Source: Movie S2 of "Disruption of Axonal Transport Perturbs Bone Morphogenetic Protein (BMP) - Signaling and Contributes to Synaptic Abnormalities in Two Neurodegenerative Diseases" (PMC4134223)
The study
The authors use Drosophila larvae to ask how axonal transport by kinesin-1 and dynein motors relates to BMP signalling and to synapses at the neuromuscular junction, in motor mutants and in larvae expressing human disease proteins.

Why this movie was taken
It is one of a set comparing TKV-GFP, a tagged BMP receptor (Thick veins), in axons with normal or altered transport. Here the larva carries one mutant copy of the dynein gene roblk (roblk−/+). TKV-GFP is expressed in neurons (GAL4 driver) and is the only marker; it appears bright on grey. A segmental nerve of a dissected third-instar female larva was imaged by widefield fluorescence (100× objective). Single panel, 150 frames. The caption gives 0.2 s per frame (30 s in all), but the printed clock runs to 1 min 14.5 s (about 0.5 s per frame), so the true timing is unsure. The methods give 0.126 µm per pixel; no scale bar. In the paper's figure, cell bodies lie to the left and synapses to the right; the movie probably matches, but this is not stated.

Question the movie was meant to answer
How does the TKV-GFP signal behave along these axons over time: what moves, in which direction, and what does not?

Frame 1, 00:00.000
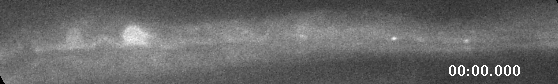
A larval segmental nerve bundles motor axons running from the ventral nerve cord to body-wall muscles, alongside sensory axons running the opposite way. In axons, microtubules point their plus ends away from the cell body, so kinesin-1 generally carries cargo outward and dynein carries it back. Tkv is a type I BMP receptor. Work elsewhere shows that motor terminals receive the ligand Gbb from muscle, and that endosomes carrying receptor complexes must travel back to the cell body for phosphorylated Mad to build up in the nucleus and support synaptic growth (PMC5802963). Roadblock is a dynein light chain; this larva has one mutant copy, so the movie asks whether partial dynein impairment changes receptor traffic.

At the start, the axons hold TKV-GFP in several pools: a weak, diffuse signal along the nerve with faint thin strands, probably individual axons or membrane; two compact puncta on the presumed synaptic side, plausibly vesicles or endosomes; fainter spots on the strands and at mid-nerve; and a large, rounded, mottled body toward the presumed cell-body side, with a dimmer one beside it. The large body is roughly 4 µm long if the stated pixel size applies, far larger than a single vesicle. It could be an axonal swelling packed with stalled receptor carriers, but a cell body or autofluorescent structure is not excluded. One frame cannot tell which pools move.

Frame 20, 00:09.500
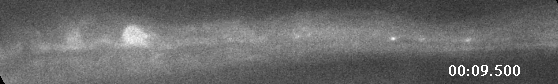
The brightest TKV-GFP pools stay parked while fainter carriers already creep outward. The large body keeps its place and shape, and the two compact puncta on the presumed synaptic side barely shift. APP carriers in cultured *Drosophila* neurons average about 0.3–0.4 µm/s while moving (PMC4039462), so even on the shorter timescale (about 4 s here) a running carrier would have covered over 1 µm, which should be visible. These puncta are therefore paused, perhaps tethered, or with opposing motors balanced or inactive. The large body's stability fits a stationary accumulation but does not identify it.

A faint spot on the thin strand near the presumed cell-body end advances steadily by about 0.8 µm toward the synaptic side. A still fainter one, on the same strand between the dimmer and the large body, seems to advance about 1.3 µm. One-way creep of this kind suggests slow, kinesin-biased transport. The faint mid-nerve patch resolves into a brighter and a dimmer spot about 1.4 µm apart, so it probably holds two carriers, neither yet running outward. The dim punctum between the two parked ones stays in place. Such a short interval cannot tie any of this to reduced Roadblock.

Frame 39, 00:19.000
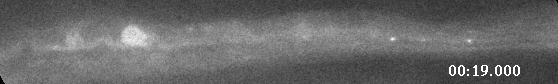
The compact TKV-GFP puncta stay parked, while weaker carriers move slowly in both directions. The large body and the brightest punctum hold position, so whatever retains them has lasted through this second interval too. The dim punctum between the two bright ones keeps its place and strength, which makes noise unlikely and favours a third stationary carrier. The most synaptic punctum shifts only about 0.2 µm outward, consistent with a tethered carrier jiggling.

The brighter mid-nerve spot starts outward at about 11 s and covers nearly 1 µm, closing on its dimmer neighbour, which hardly moves; the two are therefore being driven separately. On the strand near the cell-body end, the first spot gains about 1.4 µm and the one nearer the large body about 0.8 µm, so their earlier creep was real. Probably these are slow, kinesin-driven carriers.

A faint spot just synaptic to the large body creeps the other way. It has moved roughly 0.6 µm toward the presumed cell body since the start, while a patch beside it shifts little. This could be slow dynein-driven movement, but no fast retrograde run appears, and without a control that cannot be attributed to reduced Roadblock.

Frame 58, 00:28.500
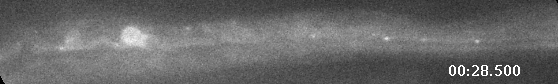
Two TKV-GFP carriers that had been paused now leave in opposite directions. The most synaptic punctum advances fairly steadily toward the presumed synapse by about 1 µm, while the brightest holds still until about 22 s, then shifts roughly 0.7 µm toward the presumed cell body. The dim punctum between them does not move, so nerve drift cannot explain both displacements.

Each probably re-engaged microtubules, with kinesin dominating the outward carrier and dynein the returning one, though motors are not labelled. Even at their fastest they cover only about 0.15 µm/s by the printed clock, or 0.35 µm/s on the caption's timing. The brighter mid-nerve spot overtakes or overlaps its dimmer neighbour at about 21 s, and the combined spot reaches about 1.1 µm beyond the brighter one's previous position. On the cell-body-end strand, both spots creep another 0.7–0.8 µm outward, the second now arriving at the margin of the large body. The faint spot just synaptic to the large body continues back by about 0.4 µm. If the orientation is right, retrograde movement persists with reduced Roadblock; whether it is slower needs a control.

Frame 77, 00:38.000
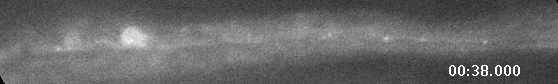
The TKV-GFP carriers keep switching independently between running and pausing. The overlapped mid-nerve spot separates by about 33 s into two that both lie farther toward the presumed synapse. The leading one ends roughly 2 µm ahead of the starting point, nearly all gained before 35 s, and the trailing one about 1.3 µm. Because two spots were already distinguishable here before they overlapped, two carriers parting again is the simplest reading; one endosome pulled apart is not excluded.

The most synaptic carrier continues outward by about 1 µm, slowing after 33 s, perhaps as fewer motors stay engaged or dynein opposes them. The brightest carrier ends its short retrograde run and holds still, while the dim punctum beside it and the large body also stay put. On the strand near the cell-body end, the spot that crept outward earlier steps back about 0.6 µm between 30 and 34 s, so that carrier is better read as bidirectional. The spot farther along the strand is lost in the large body's glare after about 32 s, so whether it stops, enters or passes beneath cannot be told. The faint spot just synaptic to the large body goes on creeping back, by about 0.5 µm: retrograde movement is sustained in it, but very slow.

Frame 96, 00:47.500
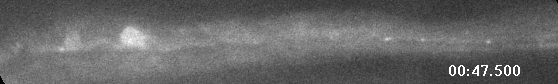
TKV-GFP traffic has slowed to small outward creeps, with no fast run in either direction. The most synaptic carrier gains only about 0.4 µm, far less than in either preceding interval. It keeps its outward bias, so it is probably held back by opposing motors, a tether or crowding rather than detached from microtubules.

The spot near the cell-body end waits until about 43 s, then regains roughly 0.4 µm outward by the end, undoing most of its earlier backward step. That supports a bidirectional carrier, perhaps one whose kinesin and dynein alternate in control. The large body ends where it began, so lasting nerve drift does not explain these gains.

The two mid-nerve spots close up at 40–43 s as the trailing one catches the leader, then stand apart again from about 45 s; each ends up nearly 1 µm farther outward. They now lie side by side, about half a micrometre apart across the nerve, so they probably run on different microtubules or in neighbouring axons, which favours two carriers over one dividing. The brightest carrier and its dim neighbour stay essentially paused. The faint spot creeping back near the large body slows, gaining only about 0.2 µm.

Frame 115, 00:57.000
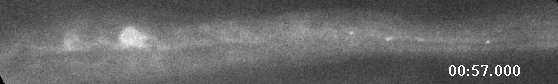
One TKV-GFP carrier now makes a clear outward run, while the carriers nearer the synapse stay paused. The leading mid-nerve carrier advances about 1.8 µm toward the presumed synapse, mostly before 54 s, and then slows almost to a stop. In its fast phase it covers about 0.25 µm/s on the printed clock, or 0.6 µm/s on the caption's timing, broadly compatible with kinesin-driven cargo. The trailing spot stays visible and creeps outward by only about 0.6 µm, so the two travel independently.

The most synaptic carrier has stopped its outward creep, and the brightest and the dim punctum remain paused, so the runner is switching on its own. Near the cell-body end, the bidirectional spot advances another 0.7 µm or so along its strand after 51 s, reaching the base of the dimmer body, where it merges with that body's signal by 57 s. The faint spot that had been creeping back beside the large body has all but stopped. The large body does not move.

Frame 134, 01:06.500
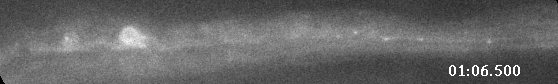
The most striking TKV-GFP movement is now at the dimmer body near the cell-body end. The carrier that reached its base along the strand no longer shows there; instead a punctum brightens within the body, appears higher along its cell-body-side margin at 60 s, and is compact and bright by 63–66 s, about 1 µm off the strand's line. The positions follow on from one another, so this is probably the same carrier turning off the strand and travelling along or within the body. If so, the body is continuous with the axon, as a bulge or loop, rather than a separate cell. Two objects overlapping at different depths, one coming into focus, is not excluded.

Elsewhere carriers mostly pause. The leading mid-nerve carrier holds still until about 63 s and then steps roughly 0.4 µm toward the presumed synapse. A stop followed by movement the same way suggests that kinesin engagement lapsed or was opposed and then recovered. The trailing spot gains about 0.2 µm and lies 2 µm behind. The most synaptic carrier creeps at most 0.1 µm and the brightest shifts perhaps 0.2 µm toward the presumed cell body, both near measurement error. The dim punctum and large body stay put, and no fast retrograde run appears.

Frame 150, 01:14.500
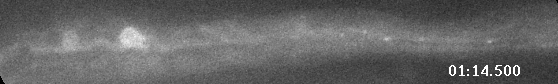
The leading mid-nerve TKV-GFP carrier goes outward again while most of its neighbours stay paused. It holds almost still until about 69 s, then advances about 1 µm toward the presumed synapse, at about 0.2 µm/s on the printed clock or 0.5 µm/s on the caption's timing. Another pause followed by movement the same way fits intermittent kinesin engagement. A faint streak shows just behind it as it leaves, perhaps membrane drawn out from the carrier or a second, dimmer carrier. The trailing spot creeps about 0.4 µm outward but falls further behind, to nearly 3 µm.

The most synaptic carrier, the brightest carrier and the dim punctum show no net travel. The punctum on the dimmer body edges a little farther along its margin by 69 s and then fades without a visible exit, so where that carrier goes is unknown.

Across the movie, the large body shifts only with the surrounding tissue, while small carriers pause and restart, mostly outward. Retrograde movement was a short shift of the brightest carrier and a slow creep, over 1 µm in the first 50 s or so, of a faint spot beside the large body. Without a control these cannot be tied to reduced Roadblock.

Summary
Motor axons carry the BMP receptor Tkv in small carriers. Elsewhere, kinesin drives such cargo toward synapses and dynein returns it. Here most TKV-GFP carriers spent long periods paused and moved in short, independent bouts (printed clock; directions assume the usual orientation). Until 19 s, the compact puncta were parked, while faint spots at mid-nerve and on the cell-body-end strand crept outward. From 19 to 38 s, the most synaptic carrier advanced about 2 µm, then slowed to a near stop. The brightest held until about 22 s, shifted roughly 0.7 µm toward the presumed cell body, and paused again. Two mid-nerve spots overlapped, parted by 33 s, closed up and parted again by 45 s. The leading one ran outward at 47–54 s, paused, stepped after 63 s, and advanced again at 69–74.5 s. If it is one carrier, it covered about 8 µm in all. A strand spot near the cell-body end moved both ways, reached the dimmer body, and then apparently travelled along that body's margin. A faint spot beside the large body crept back over 1 µm. The large body shifted about 0.4 µm, with its surroundings. This pattern fits intermittent motor engagement, though no motor was visible.

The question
Partly answered. TKV-GFP sits in a diffuse pool, a large stationary body and small carriers that alternate pauses with runs. Comparing 0, 19 and 38 s shows the most synaptic carrier going outward and the brightest shifting back; 38, 57 and 74.5 s show the leading mid-nerve carrier going outward. The large body and the dim punctum between the two bright ones show no directed transport. Net movement was mostly outward, and the only sustained retrograde movement was a very slow creep. In the study's own movie of a normal nerve, on the same printed clock, carriers run several micrometres in both directions, at up to about 0.5 µm/s outward and about 0.3 µm/s back, whereas the fastest here reaches about 0.25 µm/s. In cultured neurons, halving Roadblock also reduced vesicle movement (PMC4039462). With one nerve of each kind, few carriers, an unstated orientation and uncertain frame timing, the difference is suggestive but cannot be assigned to Roadblock.

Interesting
First, the two mid-nerve spots meet and part twice, lying side by side at the second parting. Two carriers on neighbouring tracks or axons, passing one another, is the likeliest reading; brief fusion and division is not excluded. Faster confocal imaging with two differently tagged endosome markers could distinguish them.

Second, a carrier on the cell-body-end strand reaches the dimmer body and a punctum then moves about 1.5 µm along its margin before fading. If this is one carrier, the dimmer body is part of the axon, perhaps a bulge or loop. An overlap in depth could mimic this. A membrane marker in single axons, imaged in three dimensions, would settle it.

Third, the large mottled body stays while small carriers move, and a carrier that creeps up to its margin is lost there. It could be an axonal swelling with trapped receptor, or a glial or other cell with autofluorescence. The klc−/+ movie of the same study shows immobile TKV-GFP blockages, but these are elongated clusters of separate granules, unlike this rounded body. Axonal-membrane, glial and lysosomal markers, plus driver-free nerves, would identify it; photobleaching would test whether receptor exchanges.

